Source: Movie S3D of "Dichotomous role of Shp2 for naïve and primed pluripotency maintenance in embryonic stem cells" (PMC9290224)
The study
The authors reduce or inhibit Shp2 (gene Ptpn11), a tyrosine phosphatase and signalling adapter, in mouse embryonic stem cells and test what it does in two pluripotent states: naïve (cultured with LIF plus Mek1 and Gsk3β inhibitors, "LIF + 2i") and primed (cultured with bFGF and Activin).

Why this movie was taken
It is one of four companion movies comparing wild-type and knockdown cells in the two media. Here, naïve OG2 mouse embryonic stem cells with stable Shp2 knockdown (shRNA; label "KD") are placed in primed medium (label "bFgf/ActivinA"). Single panel, transmitted light, no fluorescent marker shown. Live-cell imager, one image per hour; the printed clock runs from 0 to 66 h in the usable frames, although its printed totals differ between the first and last frames. Scale bar 500 µm.

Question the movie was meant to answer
How do Shp2-knockdown cells behave over time in bFGF/Activin medium, in number, shape and grouping?

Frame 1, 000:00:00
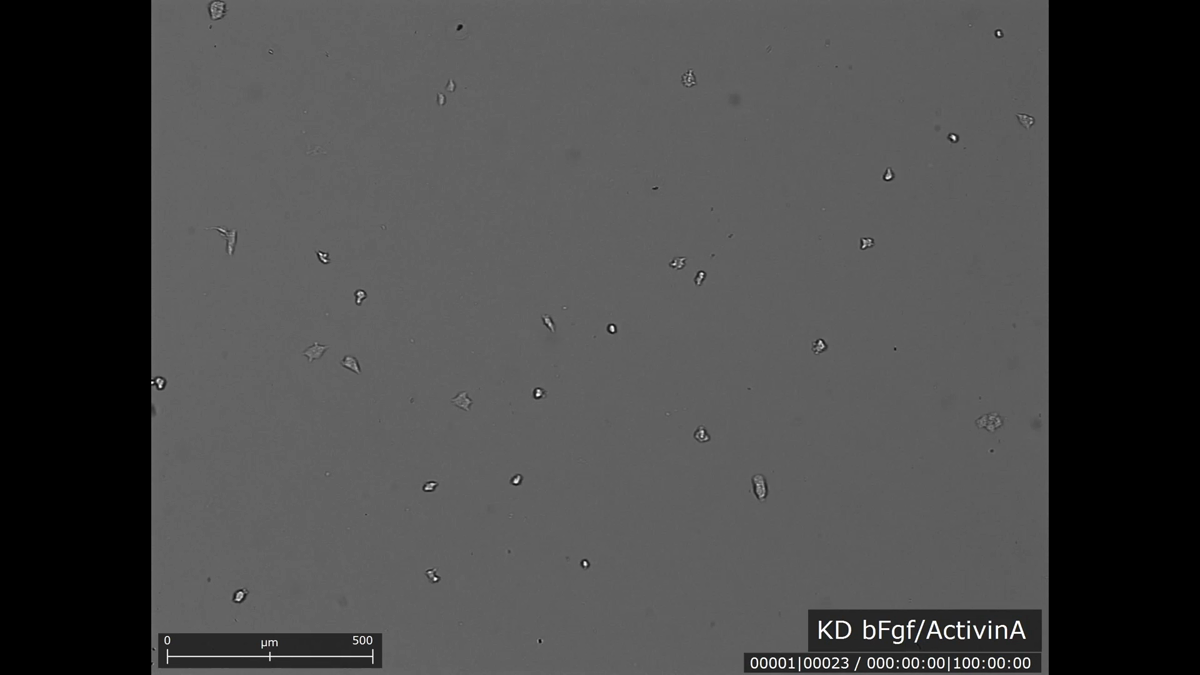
These Shp2-knockdown embryonic stem cells are leaving naïve culture for a medium that promotes the primed state. In naïve conditions, LIF sustains Stat3 signalling, Mek inhibition blocks Erk and Gsk3β inhibition stabilises β-catenin; mouse cells there typically pile into compact domes. In primed medium, bFGF activates Ras–Erk and Activin activates Smad2/3, and cells usually flatten into epithelial colonies held together by E-cadherin. Shp2 normally helps relay FGF receptor signals to Ras–Erk and can restrain LIF–Stat3 signalling. The movie therefore asks whether cells with little Shp2 can still survive, multiply and reorganise when FGF becomes a main cue. The knockdown probably leaves some Shp2, so a weakened rather than absent response is expected.

At time zero the population is sparse: roughly thirty single cells or small groups lie far apart, with no established colonies. Attachment is uneven. Some cells are compact and highly refractile, consistent with weak spreading, recent plating, mitosis or poor health, which one transmitted-light frame cannot separate. Others already grip the substrate, lying flat and angular or extending pointed protrusions. A few larger patches probably contain several cells in contact. Growth, death and pluripotent state cannot yet be judged.

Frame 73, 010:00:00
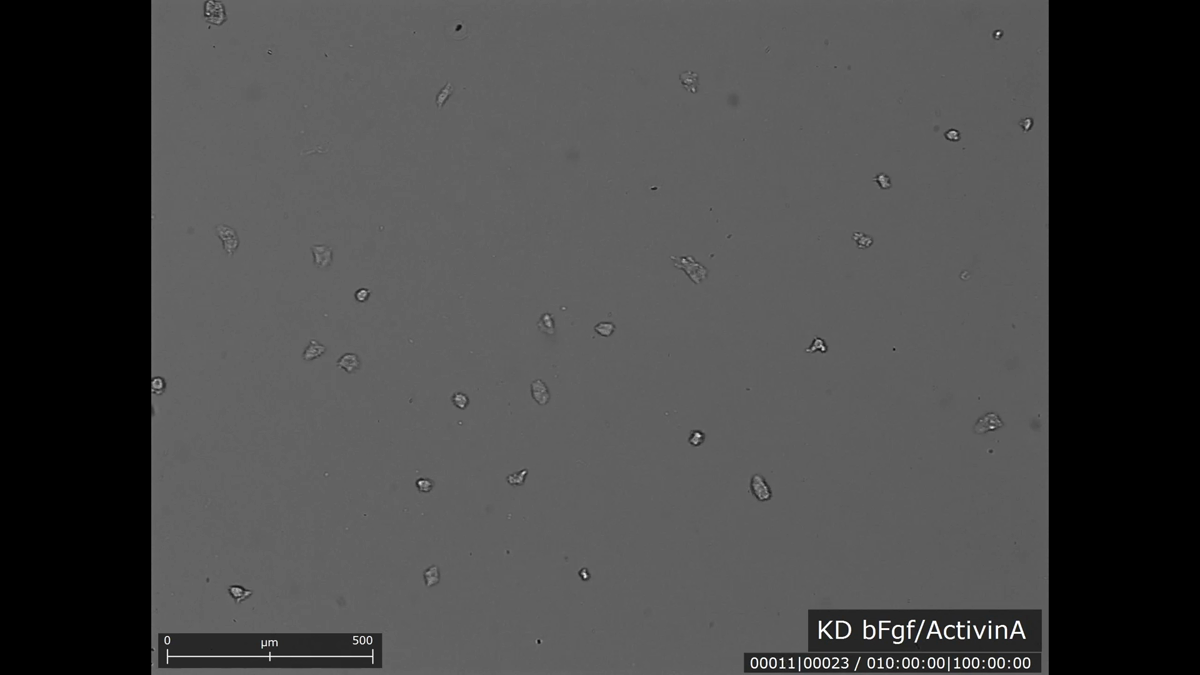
The knockdown cells are mostly settling in: they spread, probe and join neighbours, and the area they cover rises by roughly two fifths, mainly because compact cells flatten. Several refractile cells flattened within the first two to four hours, including a round central cell that became a broad oval. At least some of the bright cells at time zero were therefore viable and incompletely spread. Integrin adhesion and actin-driven protrusion probably power this, so the knockdown has not abolished spreading.

Spreading is not one-way. A flat, star-shaped cell drew in early and stayed compact, while another extended, then rounded by 6 h. A patch at the upper-left edge broke into bright lobes at 4 h and was flat again by 5 h, and a cell below the upper edge rounded, was lobed at 7 h and respread over a wider area by 9 h. Both could be divisions, though reversible contraction also fits. Two neighbouring groups near the centre touched by about 6 h and became one elongated cluster, as did a pair higher up, probably through motility and E-cadherin contacts. Such merging lowers the object count without cell loss. Ten hours is about one cycle for mouse embryonic stem cells leaving the naïve state (median 10.5 h, against 13.25 h in 2i + LIF; PMC6541595), so weak proliferation cannot yet be concluded.

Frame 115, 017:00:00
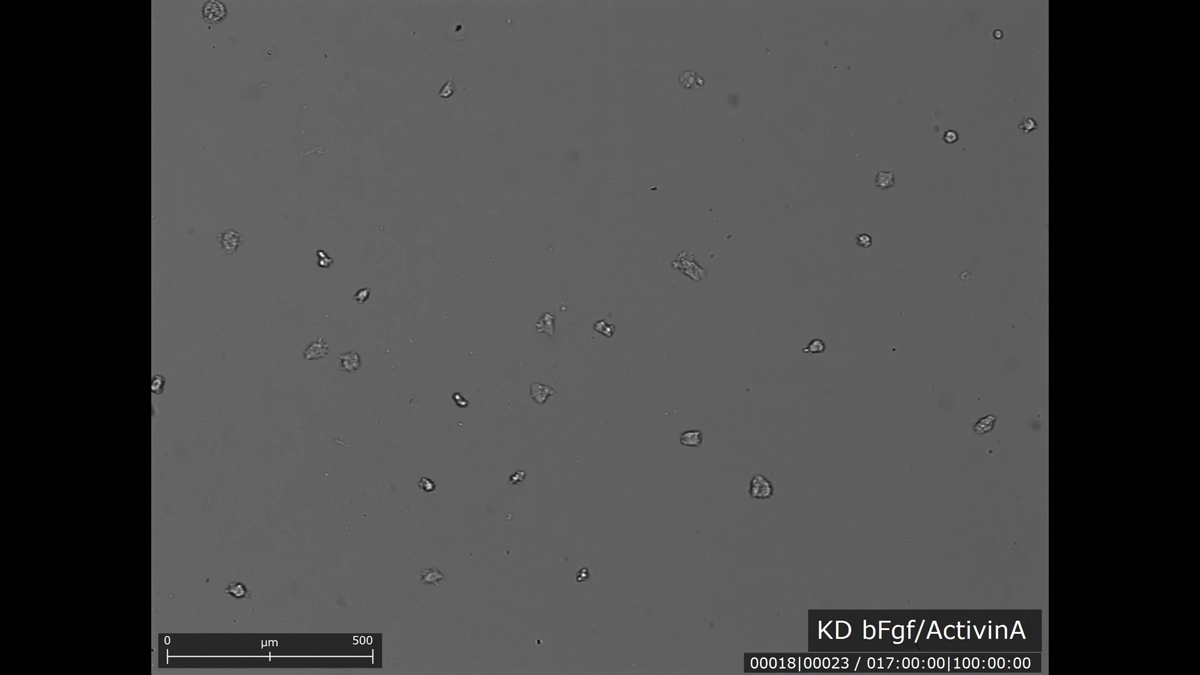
The knockdown cells are reshaping in place, and some may now be dividing. A compact cell below and right of centre became two-lobed by about 12 h, widened, then settled into a broad, flat patch, as expected if two daughters separated and spread side by side. A flat cell near the bottom drew in by about 15 h and had respread with pointed protrusions by 17 h. Rounding like this suits mitosis, when cells loosen adhesions and stiffen their cortex, but with no resolved chromosomes or clear daughter pair, simple contraction remains possible.

Other cells are harder to read. A long-flat cell on the left became a refractile, lobed cluster only after 15 h, and a rounded cell between it and the centre turned knobbly, then two-lobed; either could be dividing or blebbing in apoptosis. Whether they respread will help decide.

Occupied sites stay about as numerous and mostly isolated, so any daughters remain together and net expansion is small. Residual Shp2, or Shp2-independent signalling, probably supports this survival.

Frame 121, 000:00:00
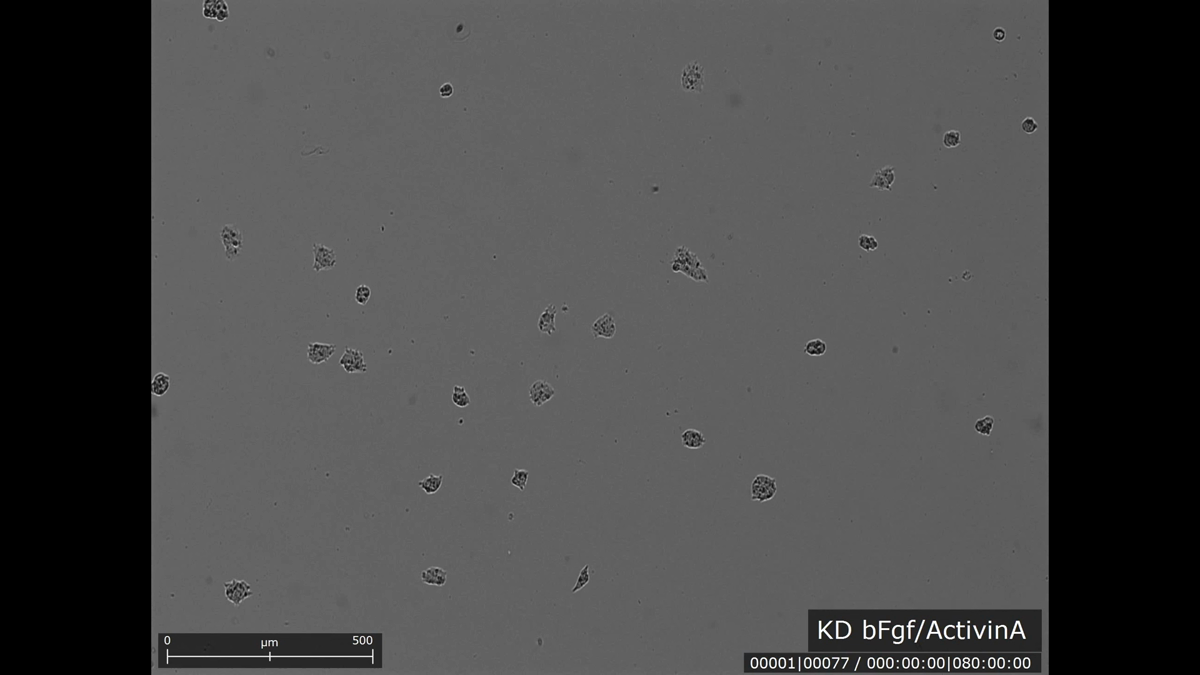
The knockdown cells have survived, and several that had drawn in have spread again. The clock has restarted, but the same constellation of cells shows this is a continuation, so zero is not a new plating and the true gap is unknown. The refractile, lobed cluster on the left is now a flat, ragged-edged patch, so it was not an apoptotic body. It probably rounded for mitosis, though reversible contraction also fits. A two-lobed cell near the centre has flattened likewise, and a knobbly cell near the bottom has become a thin spindle, which shows renewed adhesion and actin-driven extension. The two-lobed cell between left and centre stays compact and unresolved.

A few compact cells have become lobed clusters, including one at the upper edge and one on the right, which suggests daughters staying in contact. Yet the occupied sites are almost unchanged and still far apart, so expansion is slow. The darker interiors come with altered focus or contrast and are not evidence of death.

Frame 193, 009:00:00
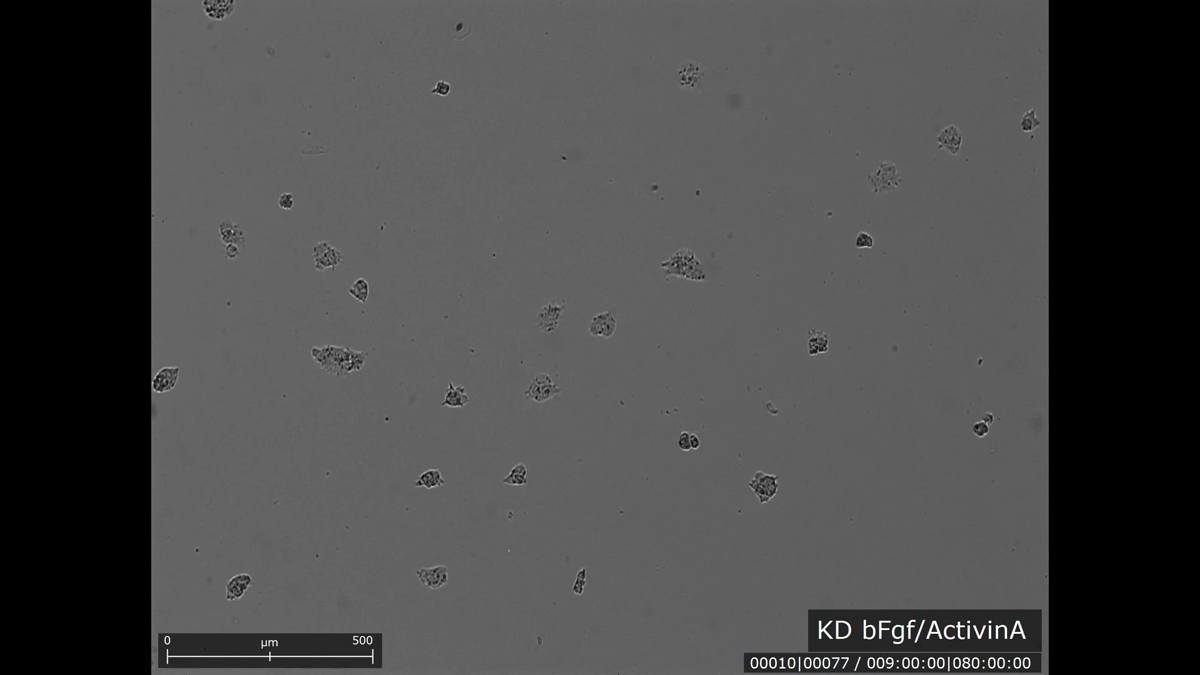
The knockdown cells are remodelling and joining neighbours, and their colonies are beginning to widen. Two patches on the left stayed apart for about 3 h while the right-hand one contracted, then touched by 5 h and became one elongated cluster by 9 h, probably through protrusion and E-cadherin adhesion. The merger removes a site without losing cells.

A cell right of centre and low in the field stretched into a pointed shape by 7 h, then became two round, touching bodies by 9 h. A flat patch near the centre pulled into two rounded bodies joined by a neck at 4–5 h and respread as one patch by 7 h. Both are candidate divisions; contraction is also possible, and fragmentation is not yet excluded for the first. Compact cells at upper right flattened, so adhesion still works with reduced Shp2. One lobed group on the right became a single compact body, so lobing alone is weak evidence of division.

A ring-like round object at upper right vanished after 7 h, probably by detaching, and a compact lobed cluster landed at upper left at 8 h, probably from suspension. Sites stay about as numerous, but covered area rises by about 15%, so expansion is modest.

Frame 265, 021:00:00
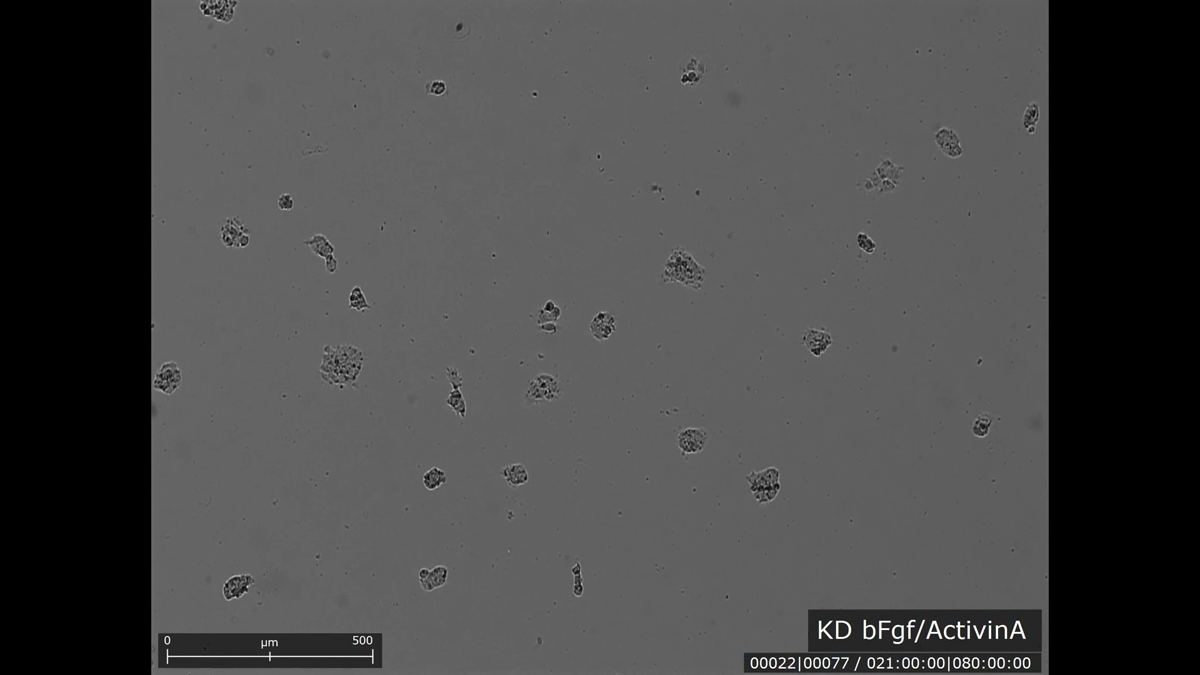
The knockdown cells are gathering into small cohesive colonies that are slowly enlarging, and at least one probable division has run through to respreading. The two round, touching bodies right of centre merged into an oval by 11 h and were a broad patch by 15 h, which argues against apoptotic fragmentation and favours daughters reattaching together.

In the newly merged cluster on the left, a cell at one end rounded and stood apart at 13 h, became two-lobed at 14–15 h and was taken back by about 17 h, as a dividing cell might be. The colony then changed from an elongated to a nearly circular patch by 21 h, while its area grew by about a quarter. E-cadherin contacts and edge tension probably round its outline, but it stayed spread. One of the central patches also showed round bodies around 15 h, then became a tighter cluster.

Behaviour still varies: one star-shaped cell stretched from about 13 h into a thin chain, while flat patches near the centre and upper edge contracted into lobes whose fate is unclear. The compact cluster that landed at upper left did not change shape at all, so it may be dead or inactive. Sites remain similar in number, yet covered area rises by about a fifth, so growth is local and slow; reduced Shp2–Erk signalling could contribute.

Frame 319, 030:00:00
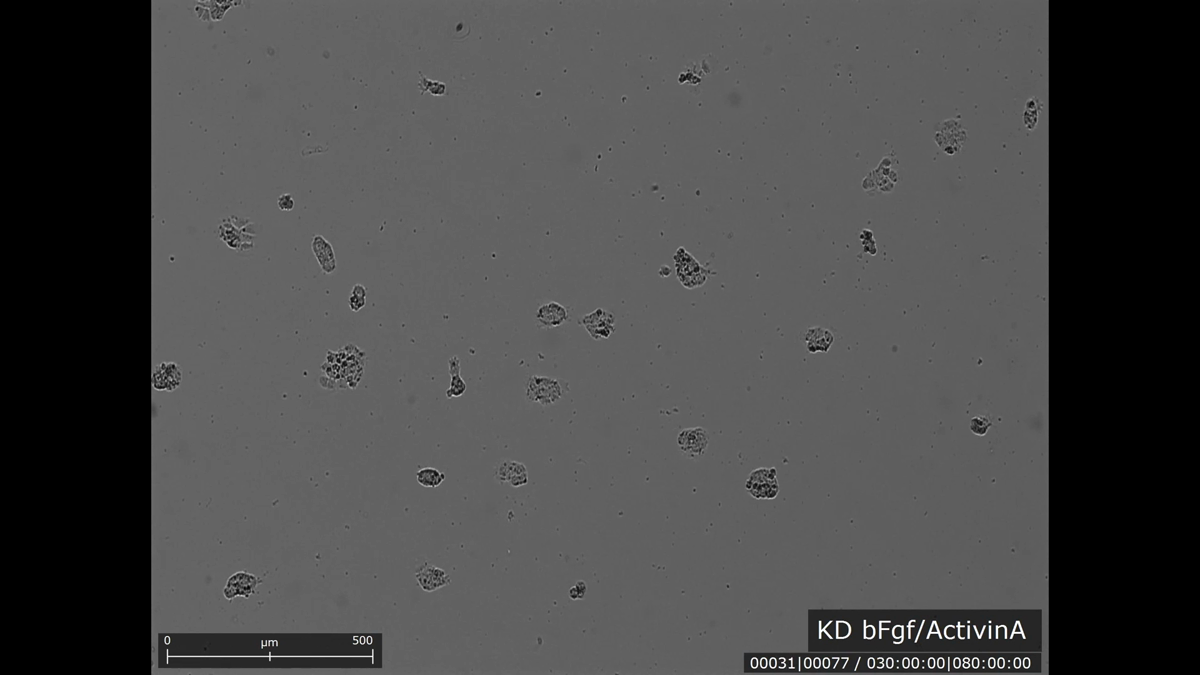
The knockdown cells are consolidating into cohesive colonies, several of which also widen, while some weakly anchored cells pull in. A split group near the centre drew its separate pieces together into one smooth oval by about 27 h. The two-part cluster at left fused likewise by 25 h, and a two-lobed group near the bottom became one patch. E-cadherin contacts and actomyosin tension probably drive this, so reduced Shp2 still permits colony cohesion.

The chain-like cells left of centre kept stretching to about 27 h, then withdrew the lower end by 30 h into a rounded body with a remaining stalk. The spindle near the bottom shortened steadily into a small lobed cluster, which could be contraction, division or early death. The large central colony became compact and knobbly, and a small round body separated from its edge at 29 h, possibly a shed or emigrating cell. The large left colony shows more rounded cells with little outward growth.

Occupied sites remain about as numerous. Total colony area rises by only about a tenth, but unevenly: the flat colonies at upper right and the fan-shaped one at upper left gain more, so local proliferation or spreading continues there.

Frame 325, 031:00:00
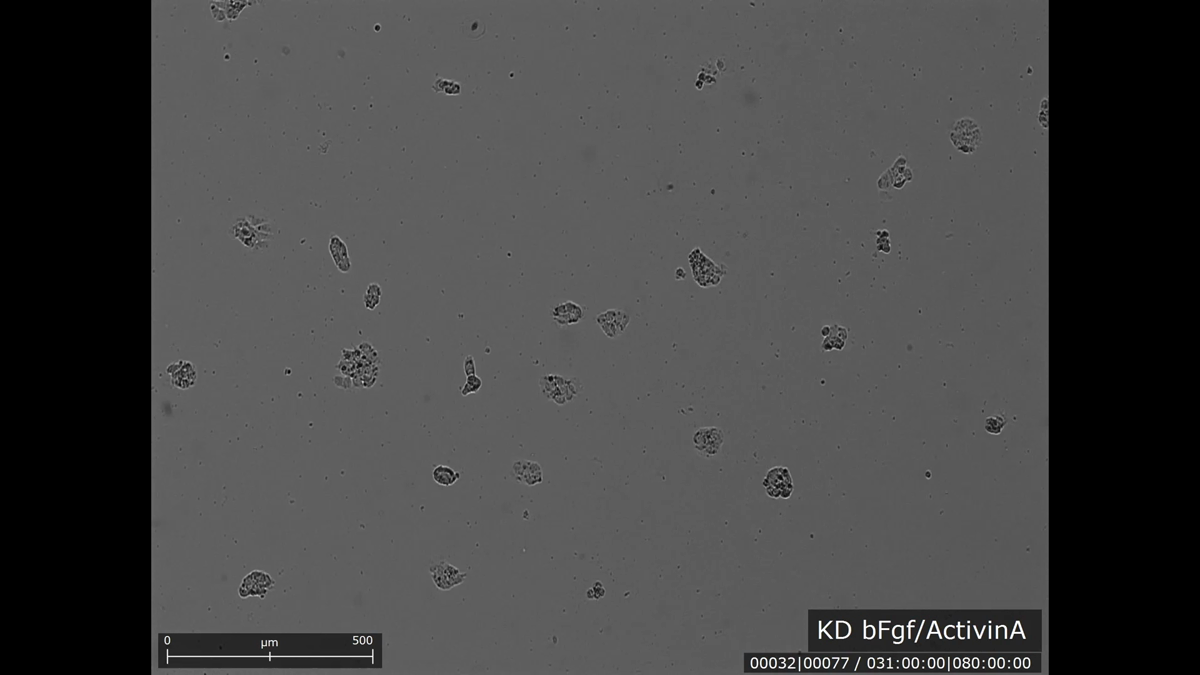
The knockdown colonies mostly hold their form this hour, but one small group is lost. The compact cluster at upper left, above the elongated colony, is gone from its place among otherwise recognisable neighbours. It had landed there at 8 h and kept exactly the same shape for 22 h, unlike the constantly remodelling colonies around it, so it was probably dead or inactive and barely anchored by integrins. The whole field has shifted together by about 35 µm and loose particles have been replaced. The companion wild-type and naïve-medium fields shift at the same clock hour, so plate handling or a medium change probably dislodged it; the common shift is not migration.

Elsewhere, cells adjust locally. The right-hand member of the central pair changes from knobbly to flatter and more triangular, so its cells are respreading. A smooth oval colony right of centre instead becomes lobed, through contraction or possibly mitotic rounding. The stalked cells left of centre now show a clearer constriction, but division is unproven. The possible shed body beside the large central colony remains nearby and separate. Nothing suggests a burst of growth.

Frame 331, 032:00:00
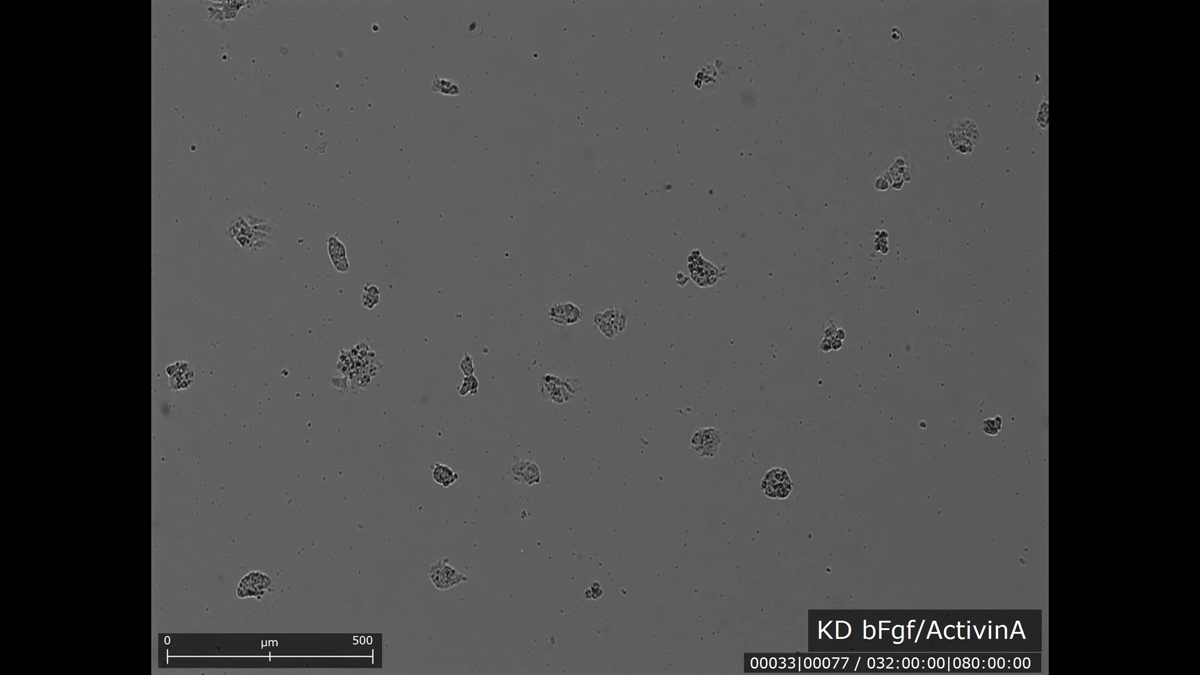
The knockdown cells are shifting between gripping the substrate and rounding up, with local shape changes and no clear growth. At the outer end of the elongated cluster at upper right, a flat cell has drawn into a smooth sphere while staying joined to its neighbours. This could be mitotic rounding or loss of integrin grip; division would need a daughter pair to follow.

The small body beside the large central colony now has a flatter extension on its colony-facing side. It is therefore probably an attached, living cell or pair, which weakens my earlier idea of a shed cell; contact with the colony is not yet clear. The lower body of the stalked group has flattened and become notched, consistent with respreading or two cells, and the right-hand lobed group has lost its separate round knob as its cells rearranged.

A tiny refractile body trailing a thin thread has landed near the upper right edge. It is probably a dead cell or debris from suspension, so it does not count as proliferation.

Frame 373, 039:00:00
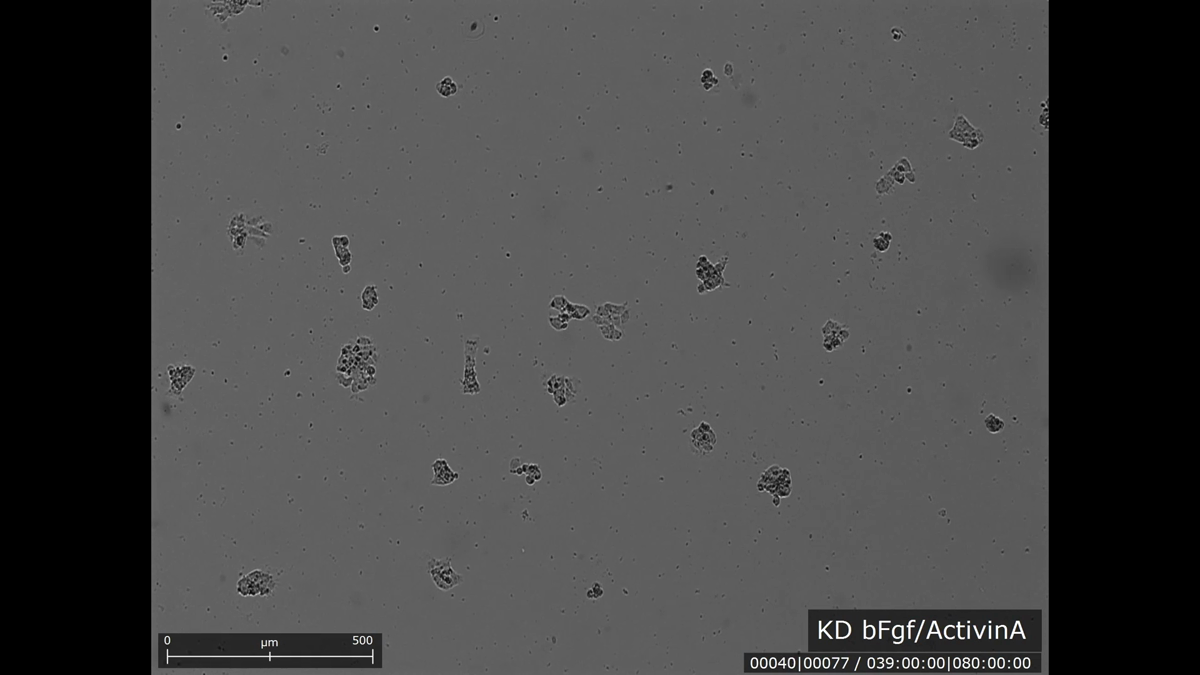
The knockdown cells keep exchanging rounded and spread states, contacts are still being made, and colonies widen modestly. The small body beside the large central colony stayed separate until about 36 h, then was joined to the colony's lower edge by 38 h; it was a living neighbour, so my shed-cell idea was wrong. The two central patches also reached toward each other, nearly bridging the gap by 35 h. The stalked group left of centre filled its constriction and lengthened into a continuous column, probably by spreading, with some division possible.

The sphere at the end of the upper-right cluster has respread into a flat patch, so its rounding was reversible; no daughter pair was resolved. The colony above it flattened into a triangle by 36 h. Conversely, the smooth round colony at lower right roughened from about 35 h and put out a small projection by 38 h, while a flat patch below centre drew into rounded bodies from 37 h and began to split. Shifting actomyosin tension and integrin grip probably underlie both directions.

Colonies remain small and widely separated, yet covered area has risen by about a tenth since 32 h. The small lobed cluster near the bottom is an exception: it has not changed shape since 31 h, so its cells are probably dead or arrested.

